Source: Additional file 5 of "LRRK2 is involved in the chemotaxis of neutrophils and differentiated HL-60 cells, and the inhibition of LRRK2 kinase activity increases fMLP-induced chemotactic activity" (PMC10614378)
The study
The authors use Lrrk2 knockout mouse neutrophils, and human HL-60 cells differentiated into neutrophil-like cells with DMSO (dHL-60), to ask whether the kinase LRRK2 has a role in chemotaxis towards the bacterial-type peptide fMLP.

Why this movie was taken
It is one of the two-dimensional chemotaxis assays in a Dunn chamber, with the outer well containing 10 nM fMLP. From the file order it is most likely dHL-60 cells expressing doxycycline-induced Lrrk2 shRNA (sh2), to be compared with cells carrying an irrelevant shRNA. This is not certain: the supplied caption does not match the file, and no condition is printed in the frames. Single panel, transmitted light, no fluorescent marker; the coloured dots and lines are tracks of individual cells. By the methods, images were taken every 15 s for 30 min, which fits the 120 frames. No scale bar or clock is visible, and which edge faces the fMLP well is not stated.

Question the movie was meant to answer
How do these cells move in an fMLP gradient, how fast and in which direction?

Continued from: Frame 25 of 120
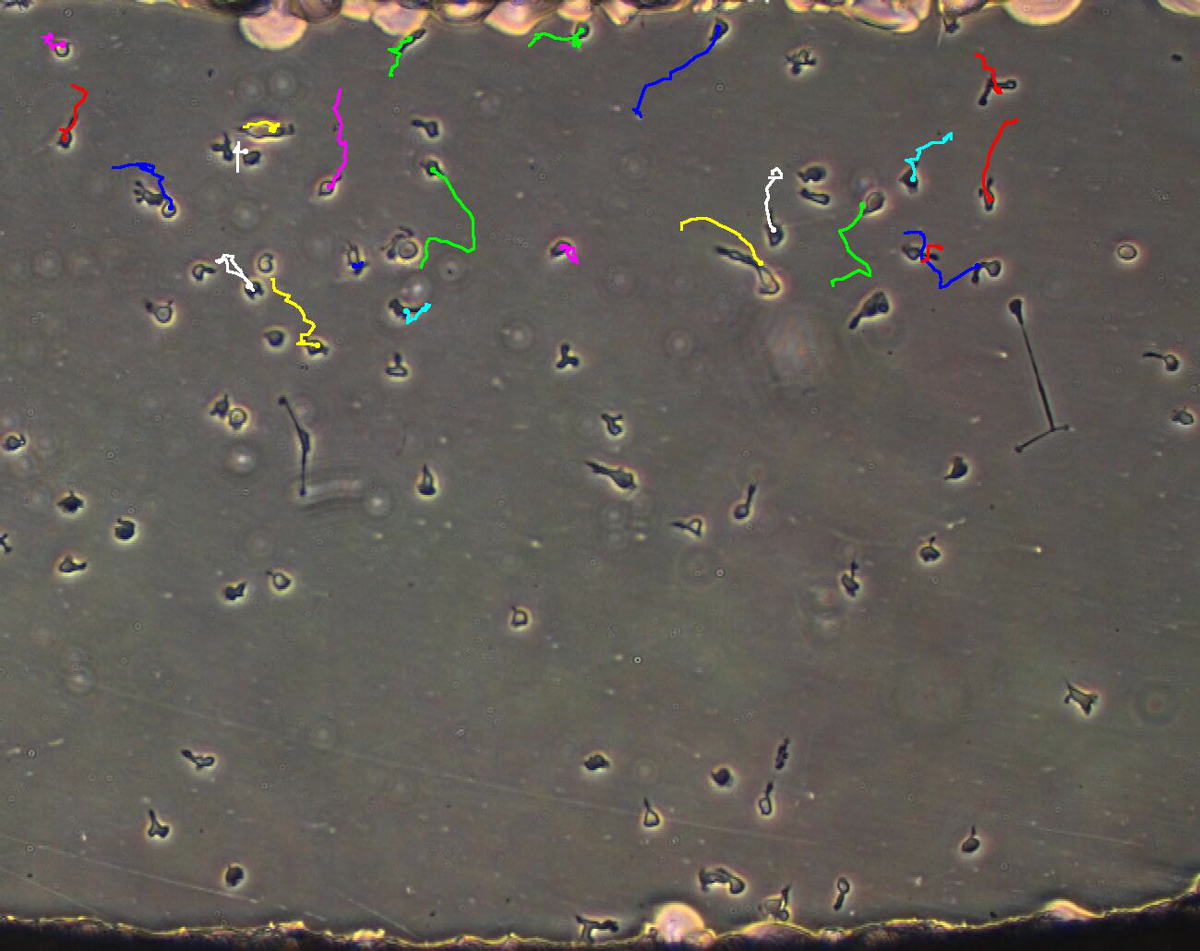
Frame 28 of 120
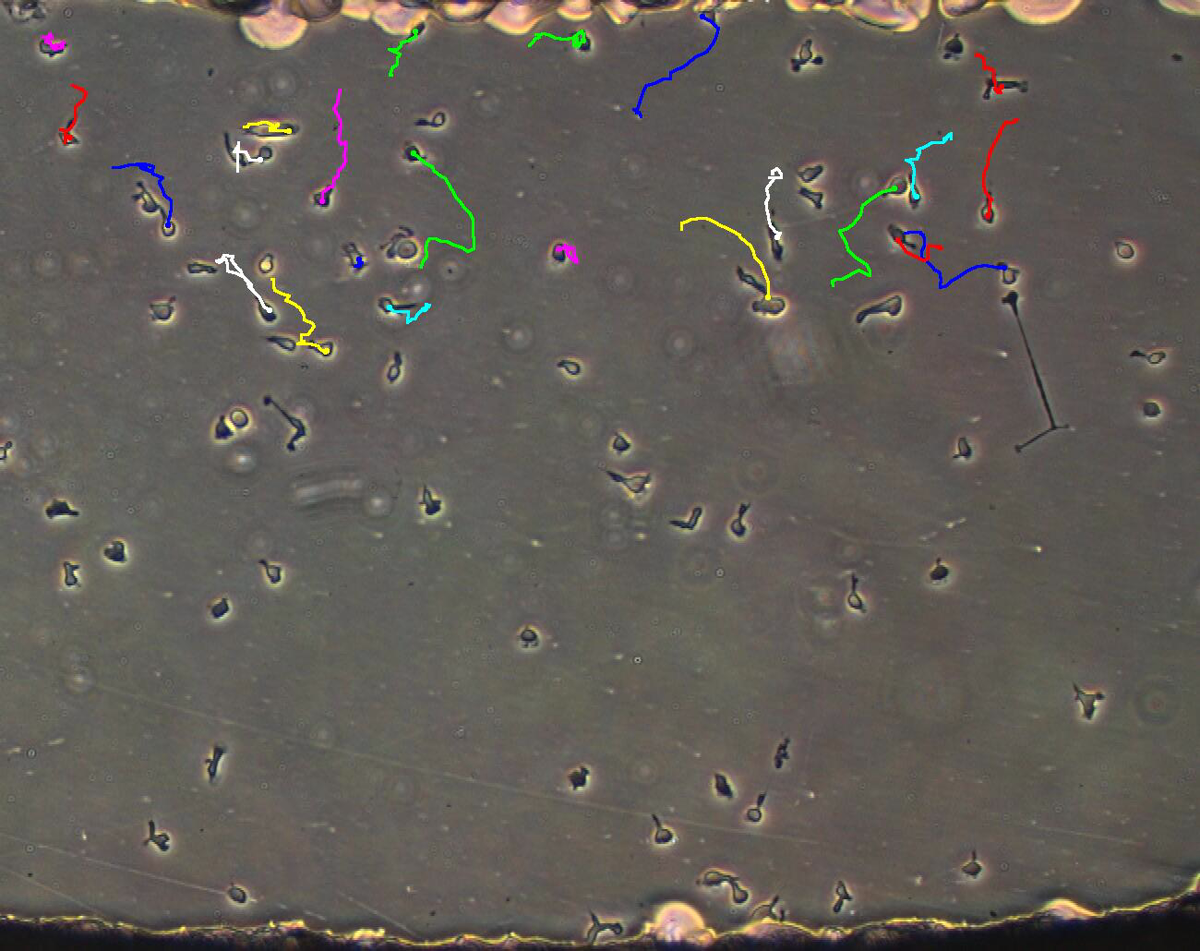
The bias toward the lower well is now complete near that well but still partial above it. In 45 s all the moving cells in the third of the bridge next to it step toward it, about two thirds do so in the middle, and those by the upper well head either way, while one cell emerges from the upper edge onto the bridge. The fastest tracked descender covers about one and a half body lengths. Several walkers keep a rounded body leading and a thin tail behind, probably a stable Rac-driven front with a myosin-contracted rear. The anchored fork and nearly stationary spherical cell argue against flow. If fMLP lies below, this would be chemotaxis with more reliable steering nearer the source, but the source remains unmarked. One tracked cell still climbs, until it touches another descending, and others head up or sideways.

A long, thin cell left of centre steadily pulls its lower end upward and bends, showing rear release without much advance of the opposite end. By contrast, the three-armed cell's broad end pulls slightly farther out while its fork holds.

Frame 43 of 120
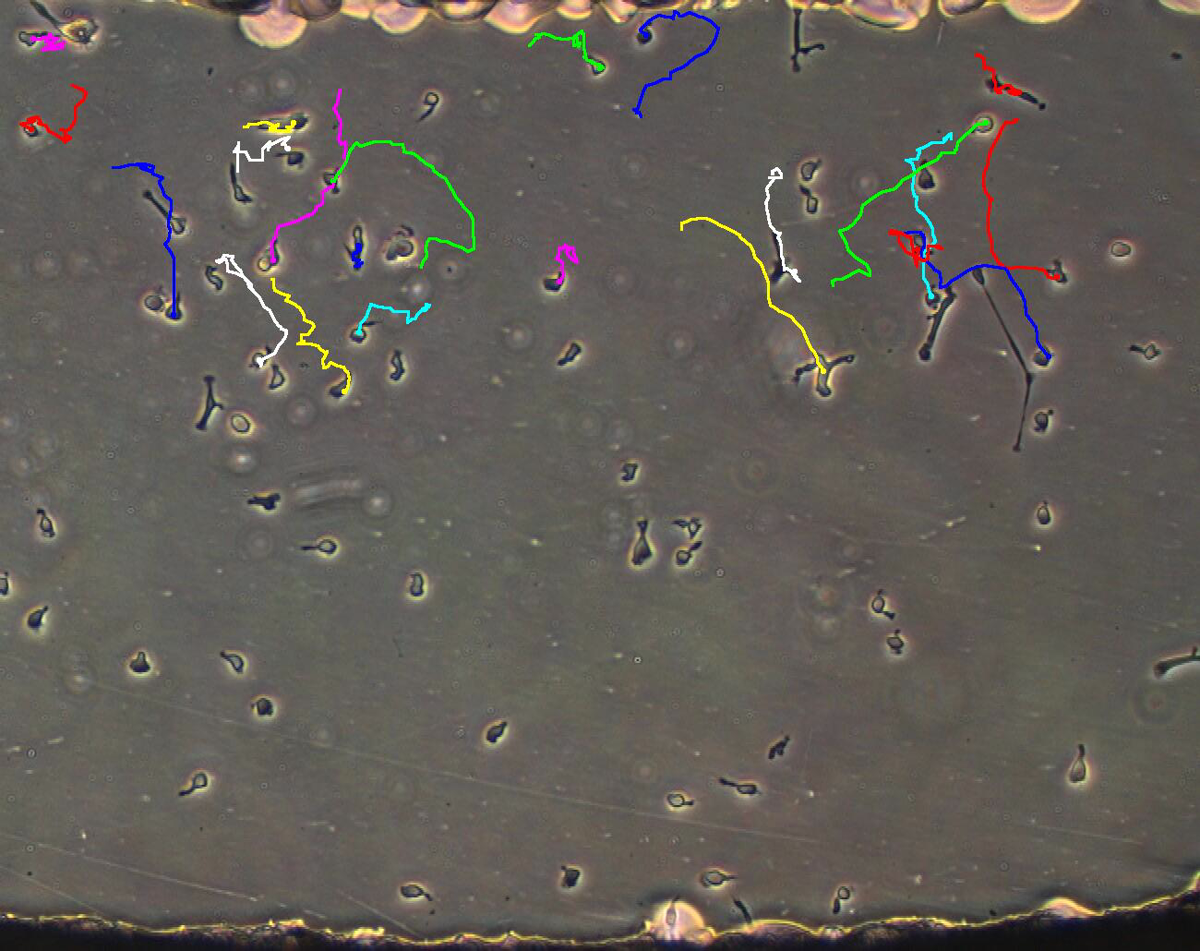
The cells now convert the bias into net travel: over about 225 s, many tracked and untracked cells step toward the lower well, one mid-bridge cell covering roughly four body lengths. Misdirected cells also correct. A climbing tracked cell curves round and descends, and the one that reached the upper edge turns back. Reorientation without reversal of the stationary cells favours active steering, probably by receptor-biased Rac fronts, if fMLP lies below. Exceptions remain: one tracked cell keeps climbing, and a straight descender turns almost 90° along the bridge.

A strap-like spread cell first forks, then draws out toward the lower well, as if competing fronts resolved to one, though it touches a neighbour at the end.

The three-armed cell's fork gives way: one arm retracts and the junction jumps toward the broad end, while the other tip stays fixed. This supports tension on uneven adhesions. A passing cell touches that tip around then, so contact may have contributed.

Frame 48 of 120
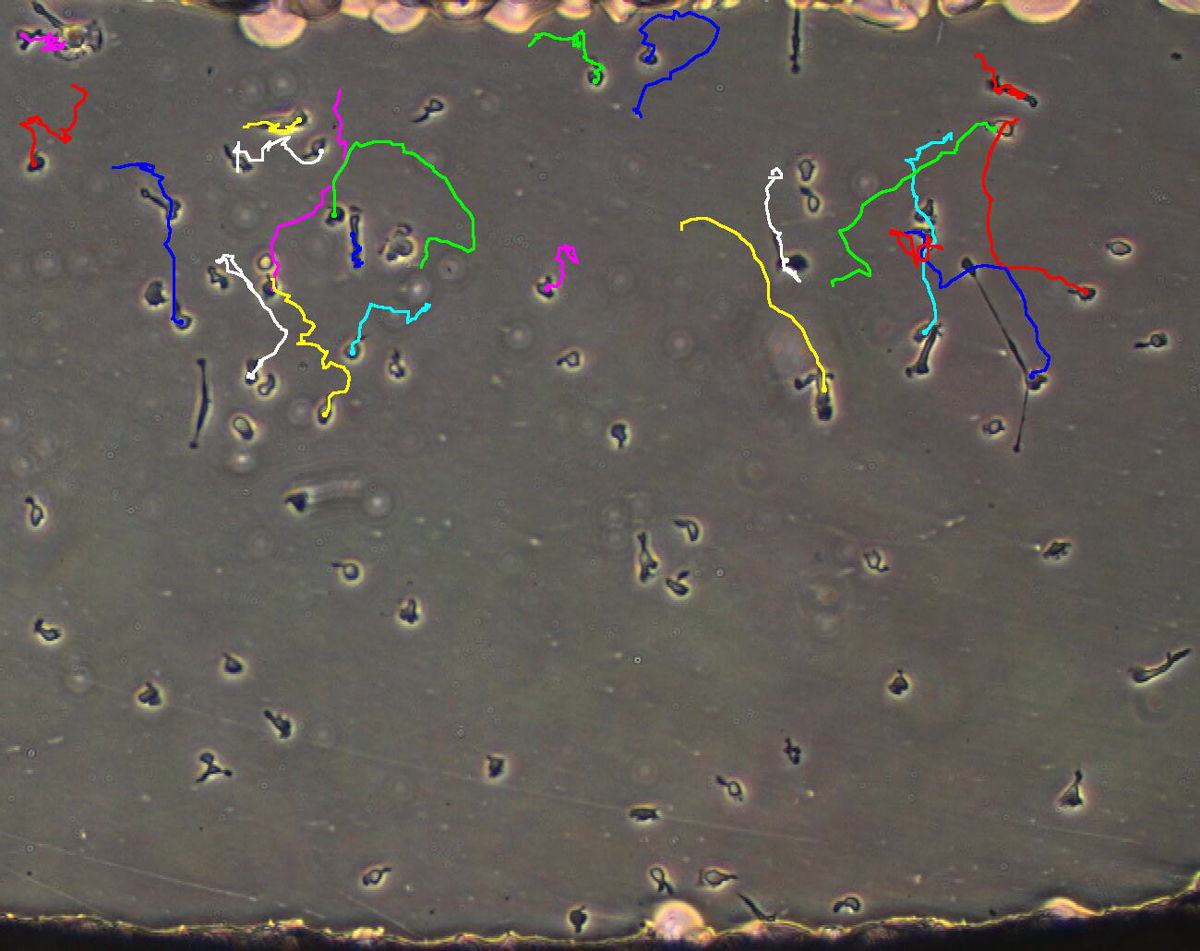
The bias toward the lower well continues, mostly as short steps: over 75 s many tracked cells advance that way, and an untracked one arrives at the lower edge. Heading remains individual, however. The persistent climber stops climbing and shifts along the bridge, the earlier sharp turner keeps running along it, and in a close mid-bridge pair one cell climbs while the other descends, so these cells are not simply reading one strong cue.

Several cells resolve competing fronts by stretching. The forked, elongated cell in the left group loses its fork and draws out into a straight rod within about 45 s, and the branched cell at the upper edge also straightens. Probably one actin-rich protrusion wins while the loser retracts under myosin tension. A tracked cell nearby lengthens upward while its lower end stays put, so protrusion is not yet matched by rear release.

The three-armed cell's broad end pulls farther away, but its junction and far tip hold. A tracked cell now touches that junction, which does not give way, weakening the idea that contact alone triggered the earlier release.

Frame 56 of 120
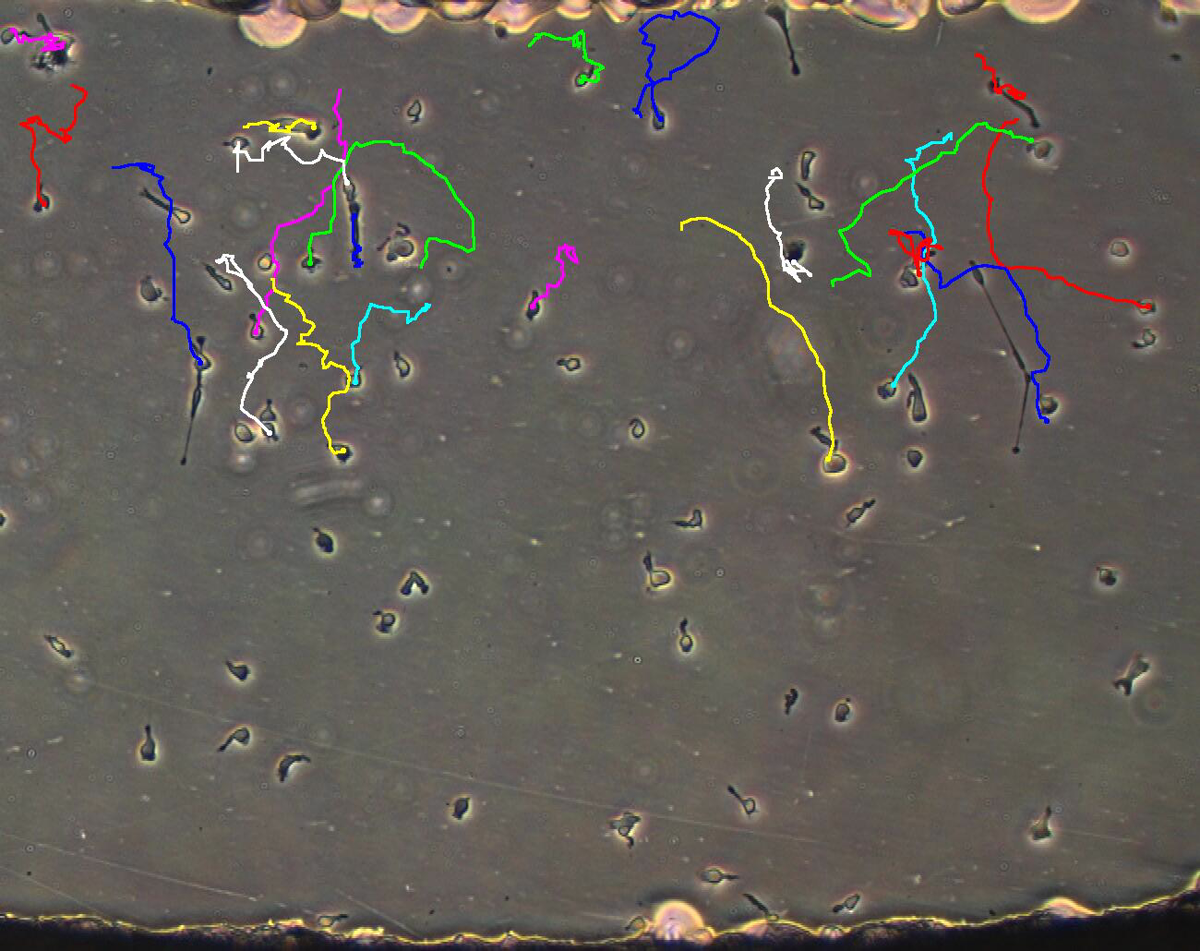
The bias toward the lower well is now close to a consensus among the tracked cells: over 120 s most descend, several by one to three body lengths, and the cell that had looped near the upper edge walks straight down. Even the former climber, after shifting along the bridge, starts to descend, while the sharp turner keeps running mostly along it. The spherical cell stays put, so this remains active steering, probably by Rac fronts biased toward one side, with the fMLP source still unconfirmed.

Contacts are mostly brief. A long mid-bridge body near a tracked cell resolves into two separate motile cells, so part of its length was two touching cells. The long mid-bridge descender broadens and is among the fastest, covering about three body lengths with a touching neighbour close behind, so contact does not hold it back.

The cell touching the three-armed cell's junction moves off, and the junction still holds, further weakening contact as the sole trigger for release. The broad end eases slightly back toward it, so the steady stretching has paused.

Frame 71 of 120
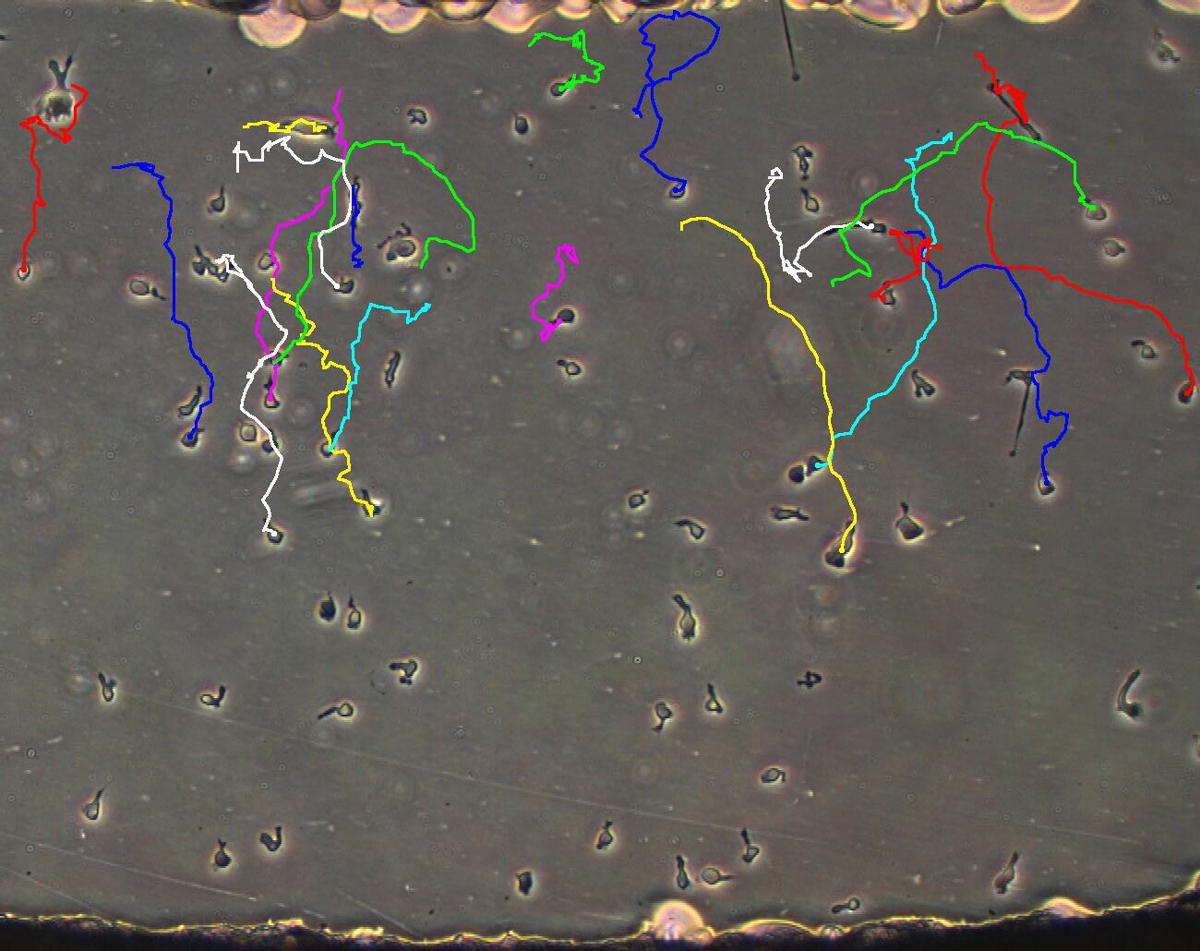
The cells now turn the bias into near-uniform travel toward the lower well: over 225 s most tracked cells descend, some by about four body lengths. If a compact body is about 10-12 µm, that is roughly 10-13 µm/min, within the usual neutrophil range. The sharp turner, long running along the bridge, finally curves down, and the looping cell near the upper edge keeps descending, fitting repeated, biased re-steering of Rac-driven fronts. Exceptions persist: one spread, dark cell near the right group runs sideways and slightly up, drawing out a long tail, and a mid-bridge tracked cell abandons its descent and sidesteps.

The three-armed cell's broad end detaches and recoils to its junction, mostly within 45-75 s, the strand kinking as it goes, while the far tip holds. Stored tension was probably released when adhesions failed, with myosin II gathering the slack; the easing noted last time was probably its onset. The tracked cell that had touched this junction keeps moving away, so continuing contact cannot explain the release.

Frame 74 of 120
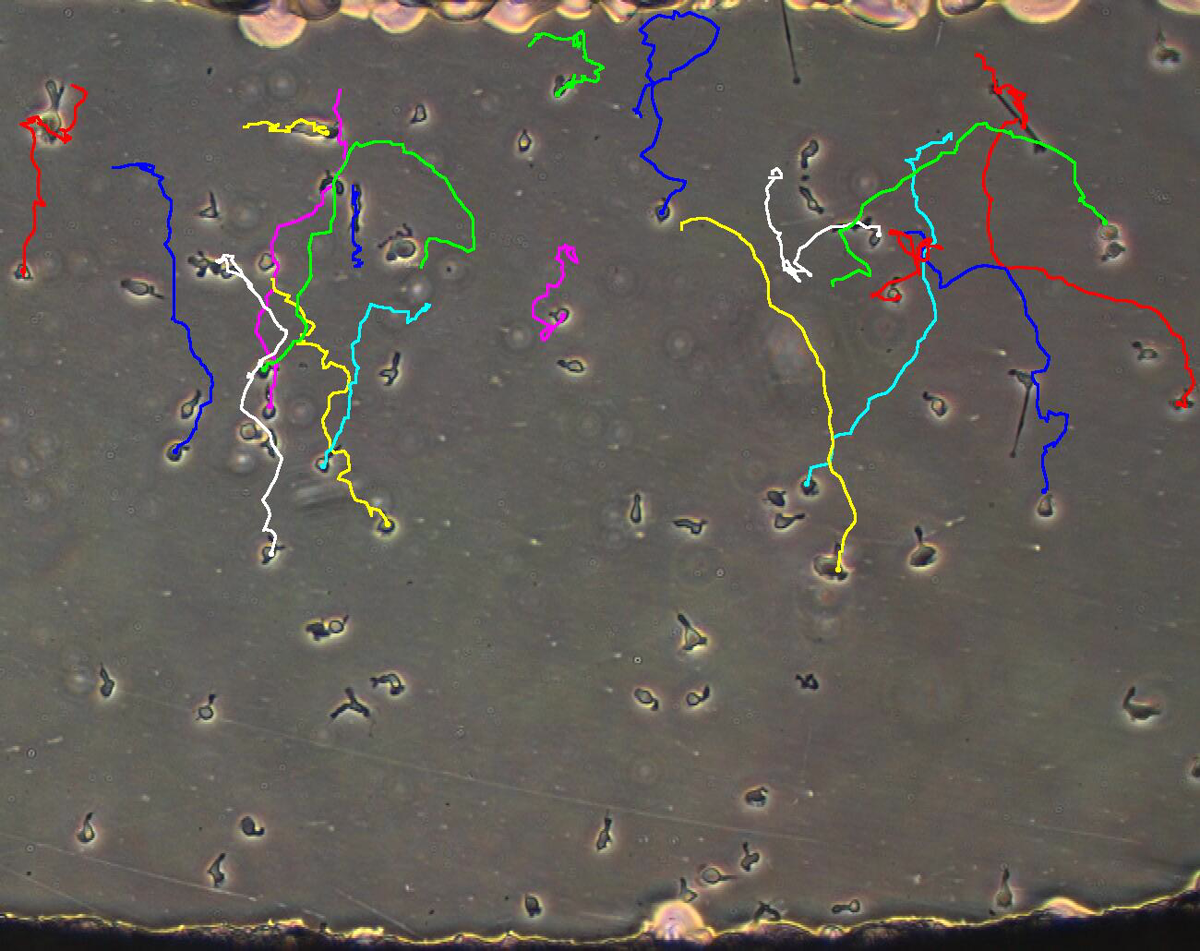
The downward bias persists: over 45 s most tracked movers advance about a body length or less toward the lower well. A broad untracked cell in the right group does the same with its tail trailing, keeping a stable front.

One tracked cell in the dense group apparently goes the other way abruptly. It barely moves in the first 15 s, then its position empties while a dark body appears about three body lengths nearer the upper well, and as far again 15 s later. Its track ends. If this is the same cell, well over 100 µm/min is too fast for crawling, so it probably detached and drifted. Upward drift would argue further against flow explaining the descent.

Near mid-bridge, two separate cells converge and touch. Below them, a tailed cell becomes three-pronged, probably with competing Rac-driven protrusions. The former three-armed cell's junction and far tip still hold after the recoil.

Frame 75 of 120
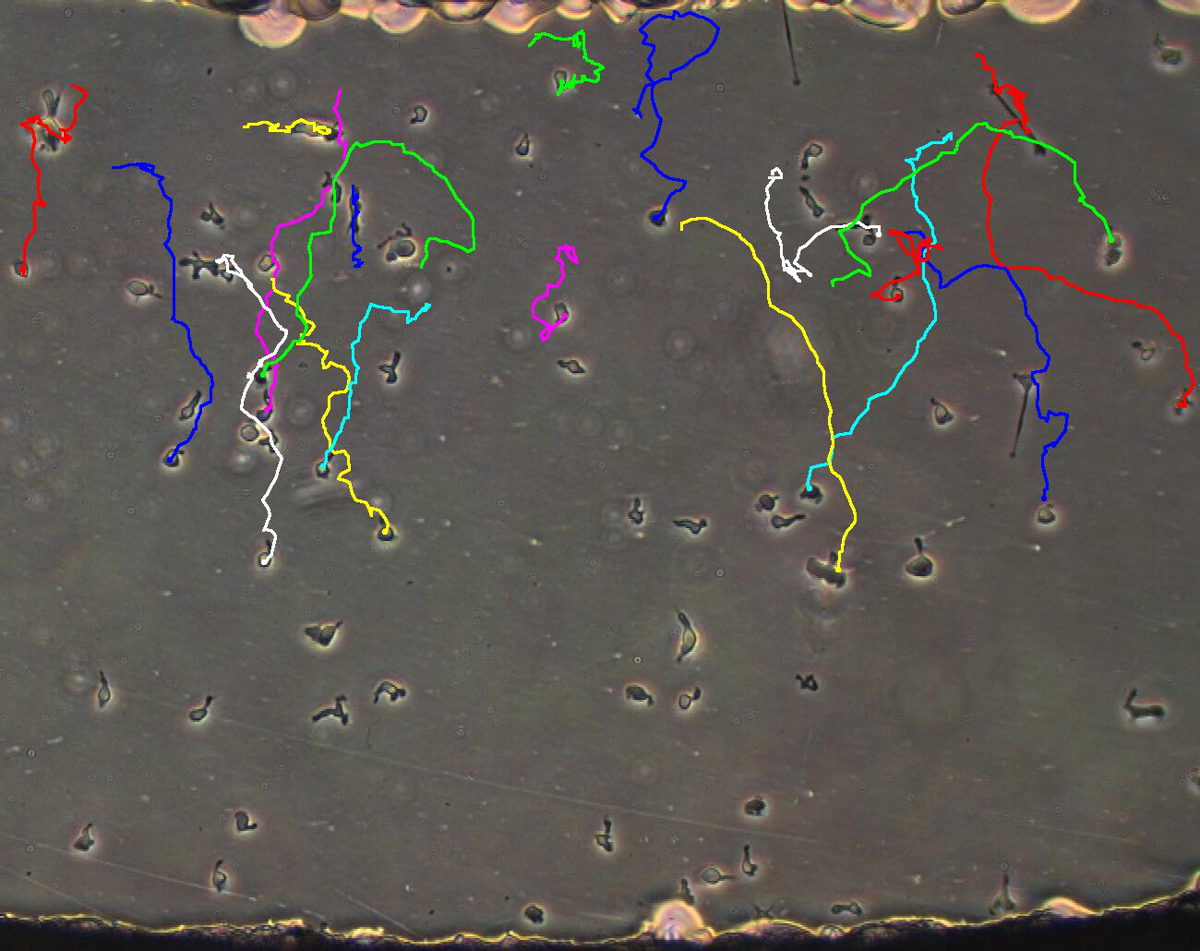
The cells keep inching toward the lower well, and over these 15 s the main activity is choosing and reshaping fronts. Below the mid-bridge group, a tailed cell with two prongs at its leading base loses the side prong and becomes a spindle pointing toward that well, its tail still attached. Probably one Rac-driven protrusion has won while myosin II gathers in the loser. To the left, an inverted-Y-shaped cell also loses its clear fork, but shifts mainly along the bridge, so resolving competition does not always favour the lower well.

The leading tracked cell keeps its dark front spread across its direction of travel, with only a short tail, and hardly advances. Its untracked neighbour moves down a fraction of its body length with its tail in tow. The pair of touching bodies above the inverted Y draws into one compact, triangular outline, so either they overlap or they were one cell. The former three-armed cell's junction and far tip still hold, as expected for active crawling rather than drift.

